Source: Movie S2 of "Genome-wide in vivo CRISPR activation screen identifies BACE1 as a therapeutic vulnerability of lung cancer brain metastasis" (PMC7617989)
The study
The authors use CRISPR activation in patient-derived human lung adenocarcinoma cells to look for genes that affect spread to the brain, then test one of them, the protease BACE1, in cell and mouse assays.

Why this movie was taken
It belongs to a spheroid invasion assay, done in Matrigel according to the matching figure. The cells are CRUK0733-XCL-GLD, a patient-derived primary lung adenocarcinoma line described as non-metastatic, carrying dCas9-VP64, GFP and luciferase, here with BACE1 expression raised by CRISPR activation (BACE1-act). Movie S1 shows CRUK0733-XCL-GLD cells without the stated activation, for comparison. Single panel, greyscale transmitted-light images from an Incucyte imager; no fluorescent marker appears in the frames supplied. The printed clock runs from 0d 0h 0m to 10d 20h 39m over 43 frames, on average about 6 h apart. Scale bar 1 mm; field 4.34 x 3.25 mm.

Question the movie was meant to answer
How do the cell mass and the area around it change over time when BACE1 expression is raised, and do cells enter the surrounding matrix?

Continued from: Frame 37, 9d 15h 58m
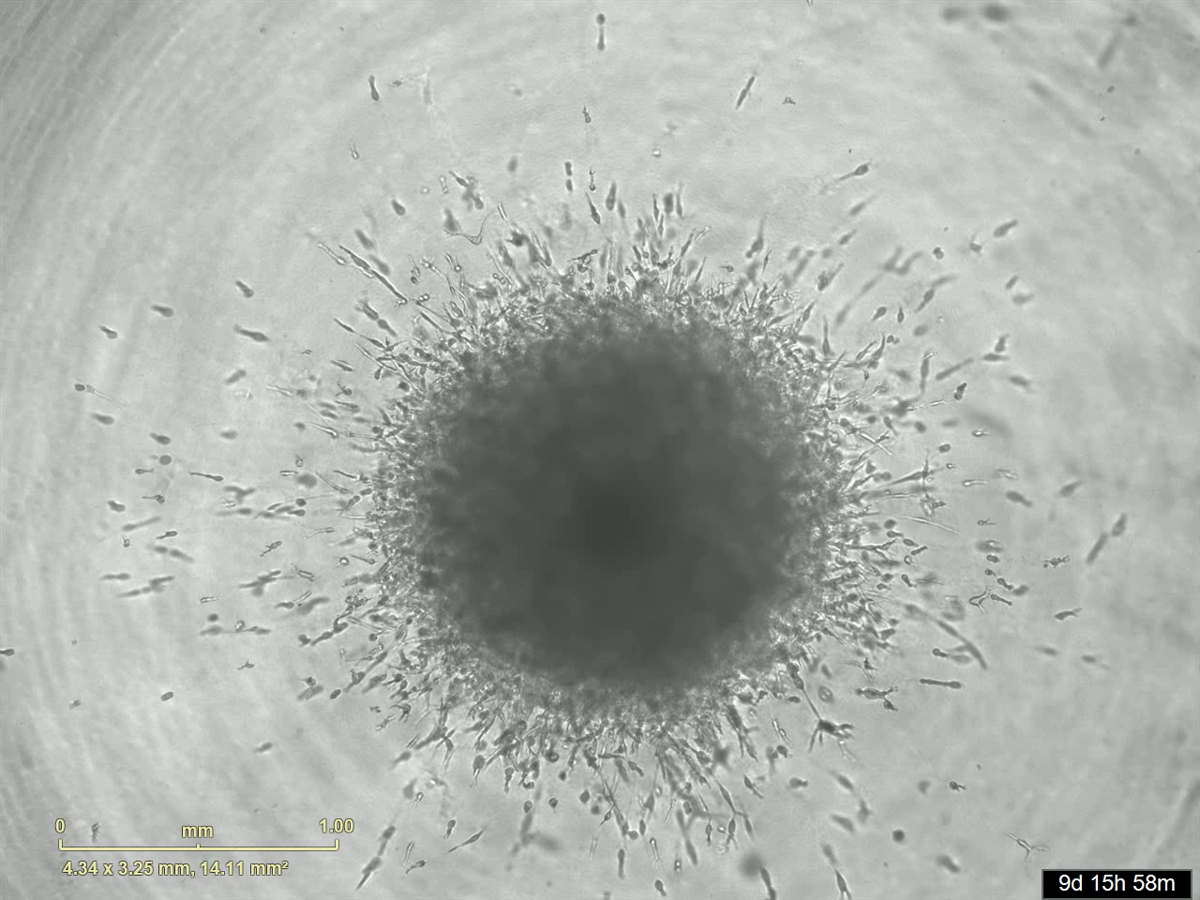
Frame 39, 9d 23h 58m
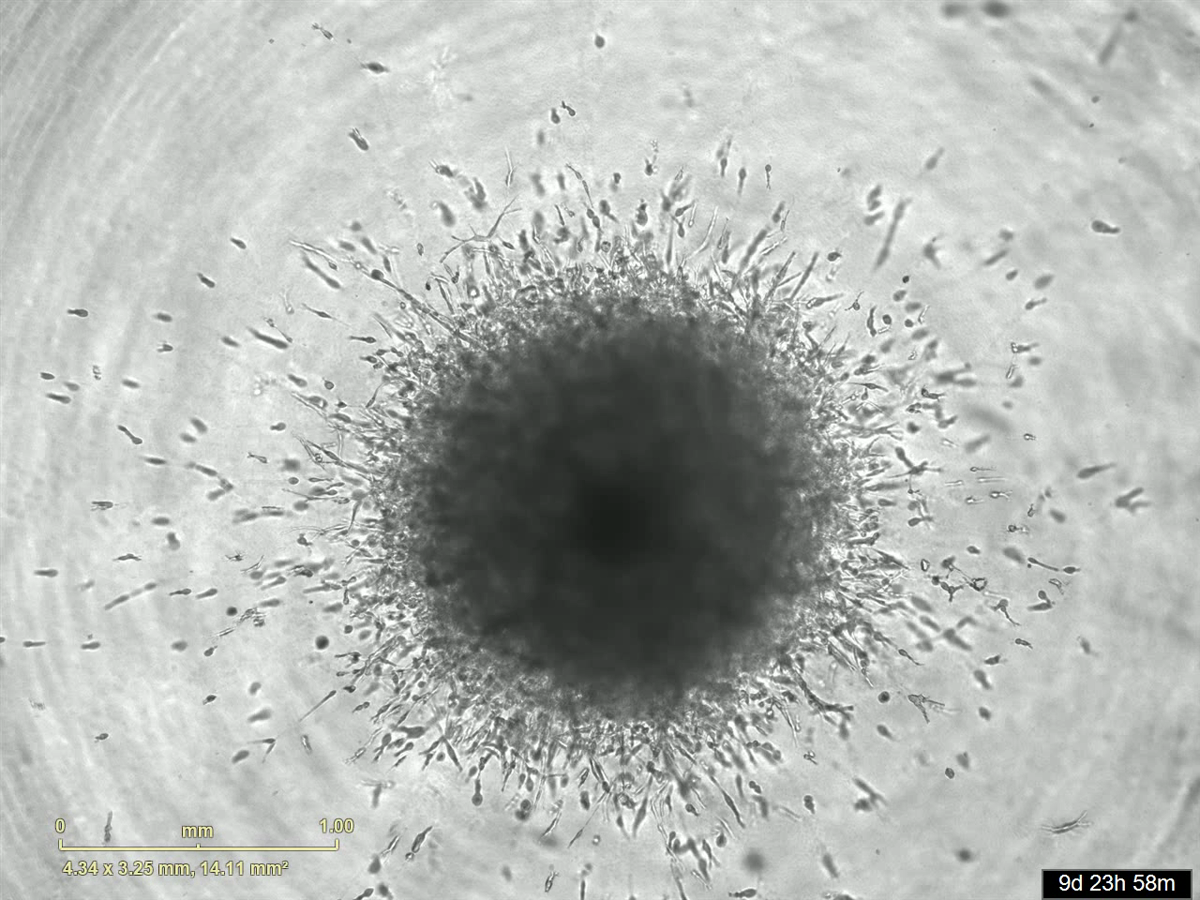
The tumour cells keep dispersing at the established pace, with no new behaviour in these 8 h. The opaque core widens only slightly, from about 1.45 to 1.5 mm, and the strand tips by about 0.1 mm to roughly 2.2 mm, close to the limit of measurement. Turnover is much faster in the halo, where most lone cells have changed position and cannot be matched one to one.

Individual cells still alternate between moving and pausing. One distant cell, stretched radially at the start, has shortened into a small round body by 9d 20h 39m and remains there. That fits retraction of its process before a pause or division, though early death is possible. Another nearby advances about 0.1 mm, then stays put with its long axis turned across the radial direction, so radial guidance is a bias rather than a fixed track.

The core darkens abruptly in the last 3 h as the gel brightens. The control in Movie S1 does the same at the same hour, so this is an exposure or contrast change, not sudden necrosis or thickening.

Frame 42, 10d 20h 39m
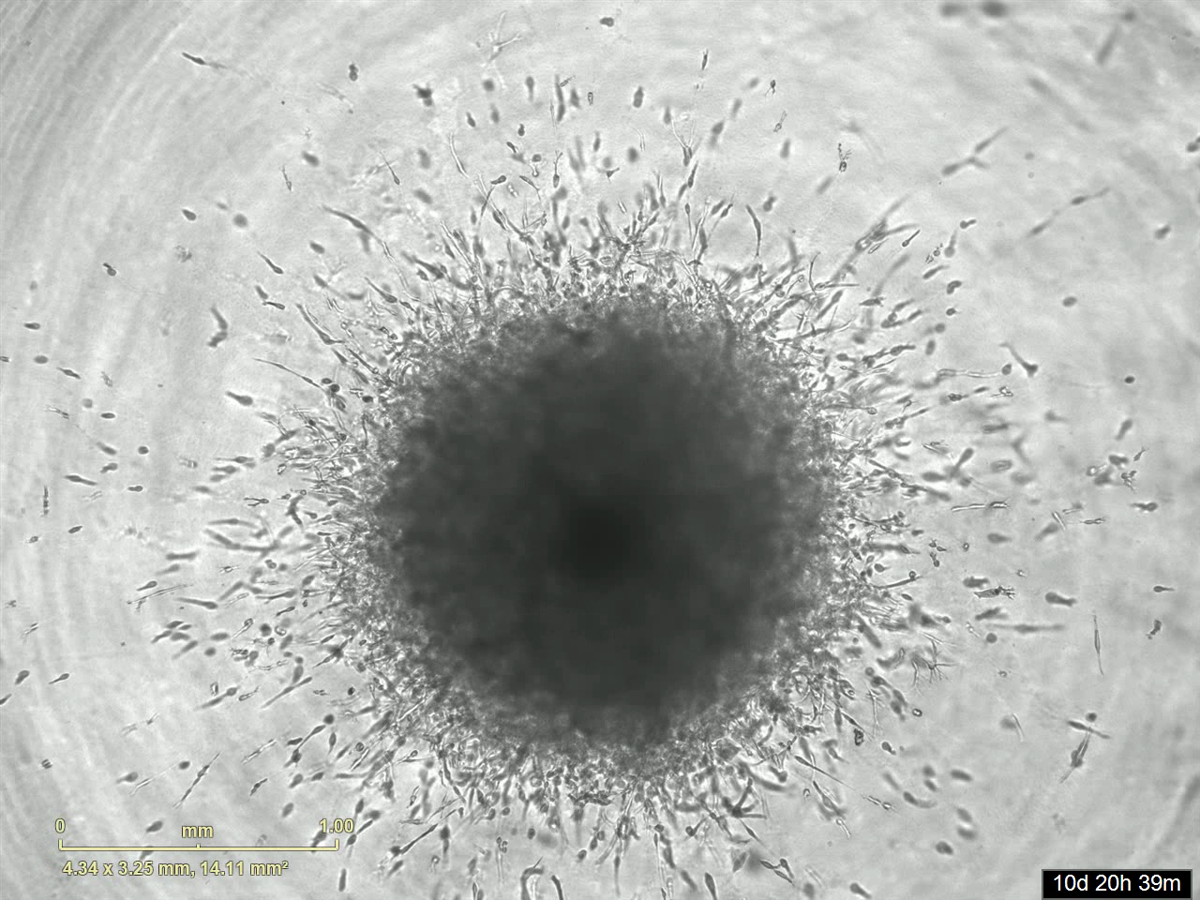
The spheroid keeps growing and shedding cells to the end, with no clear sign that invasion is slowing. Over about 21 h the opaque core widens from about 1.5 to 1.6 mm and the strand tips from about 2.2 to 2.4 mm, roughly 5 to 7 µm/h per side, though the blurred front makes this approximate. Division probably still replaces emigrants, while spreading may help widen the core.

Lone cells now fill the sparser sectors and reach the field edge, so some escapees are probably uncounted. One long radial strand at 10d 15h 58m seems to have split by the end, its elongated tip standing clear ahead, consistent with a leader loosening its junctions. The core lightened and then darkened again, which supports the exposure explanation rather than necrosis.

Overall, BACE1-activated cells first cohered, then, probably once gel was added, invaded collectively and individually. The unactivated spheroid in Movie S1 does the same, so raised BACE1 is not needed for any of these steps. Since the spikes appeared, its core has grown almost as much (about 1.1 against 1.2 mm), but its front has gained less (about 1.4 against 1.85 mm) and its halo is much thinner. The contrast fits BACE1 promoting dispersal more than bulk growth, but it rests on one spheroid each with unequal starting sizes, so replicates are needed.

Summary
These lung adenocarcinoma cells both cohere and invade, and their surroundings probably decide which dominates. From 0 to 2d 8h, the loose aggregate contracted from about 1.2 to 0.45 mm and rounded into a spheroid, probably through cadherin contacts and actomyosin tension. Between 2d 16h and 2d 20h 39m the surroundings changed and the spheroid shifted about 0.3 mm, probably because Matrigel was added. Spikes were visible by 2d 23h 58m and became a corona by 3d 16h, as edge cells probably gripped matrix through integrins and pushed or digested a path.

Invasion then ran by two routes. Strands advanced as a collective front, their tips spanning about 1.35 mm at 6d 16h, 2.1 mm at 9d 16h and 2.4 mm at the end. From about 4d, single cells broke away; their numbers rose sharply after 7d 8h, forming a halo that reached the field edge. The opaque core still widened to about 1.6 mm, so division probably replaced emigrants, although spreading may contribute.

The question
The movie clearly answers the descriptive question: with BACE1 raised, the mass compacts, then expands, and cells enter the surroundings, taken to be Matrigel, as strands and singly. The frame at 2d 8h shows the smooth spheroid, 6d 15h 58m both routes, and 9d 15h 58m and 10d 20h 39m wide dispersal at several depths of focus. The unactivated spheroid in Movie S1 compacts, sprouts in the same interval and sheds single cells too, so none of these steps requires raised BACE1. What differs is extent. From 3 to 11 days the two cores gain similar width (about 1.2 mm activated, 1.1 mm control), but the activated front gains about 1.85 against 1.4 mm. When core and front are the same size (activated 7d 24h, control 9d 8h), about 100 separate cells surround the activated spheroid and about 40 the control. This fits BACE1 promoting dispersal more than bulk growth, but does not prove it: there is one spheroid each, the control began with roughly two-thirds the aggregate area, BACE1 level and activity are not visible, and division cannot be separated from migration. Replicates are needed, and invasion here does not demonstrate metastasis to brain.

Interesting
1. Invasion began 3 to 8 h after the apparent gel addition, with or without BACE1 activation. The cells may already carry the integrins and motility machinery they need, with matrix as the trigger. Moderate confidence, because the addition is inferred, though both wells change in the same interval. Test by logging the addition, then blocking β1 integrin, proteases or new transcription.

2. Escape rose disproportionately after 7d 8h, with many lone cells elongated radially; the control shows no comparable jump then. Crowding, low oxygen or gradients could favour release, and tensioned matrix could guide it. BACE1 could add to this by shedding adhesion proteins or receptors: L1CAM and NCAM1 are candidate substrates in other human cells (PMC2793532), and the study's supplement lists BACE1 cleavage sites in EGFR. The rise is fairly certain; the cause is not, since division and accumulation also add cells. Test with nuclear tracking, division and hypoxia reporters, beads in the gel to map strain, and a BACE1 inhibitor on size-matched spheroids.

3. Before 6d 16h, a separate cell or small group apparently moved about 0.2 mm back to the spheroid rim. Detachment may be reversible, implying retained adhesion rather than a complete epithelial–mesenchymal transition. Low to moderate confidence at 3 to 8 h sampling, because identity is uncertain. Test with minute-scale 3D imaging and an E-cadherin reporter.

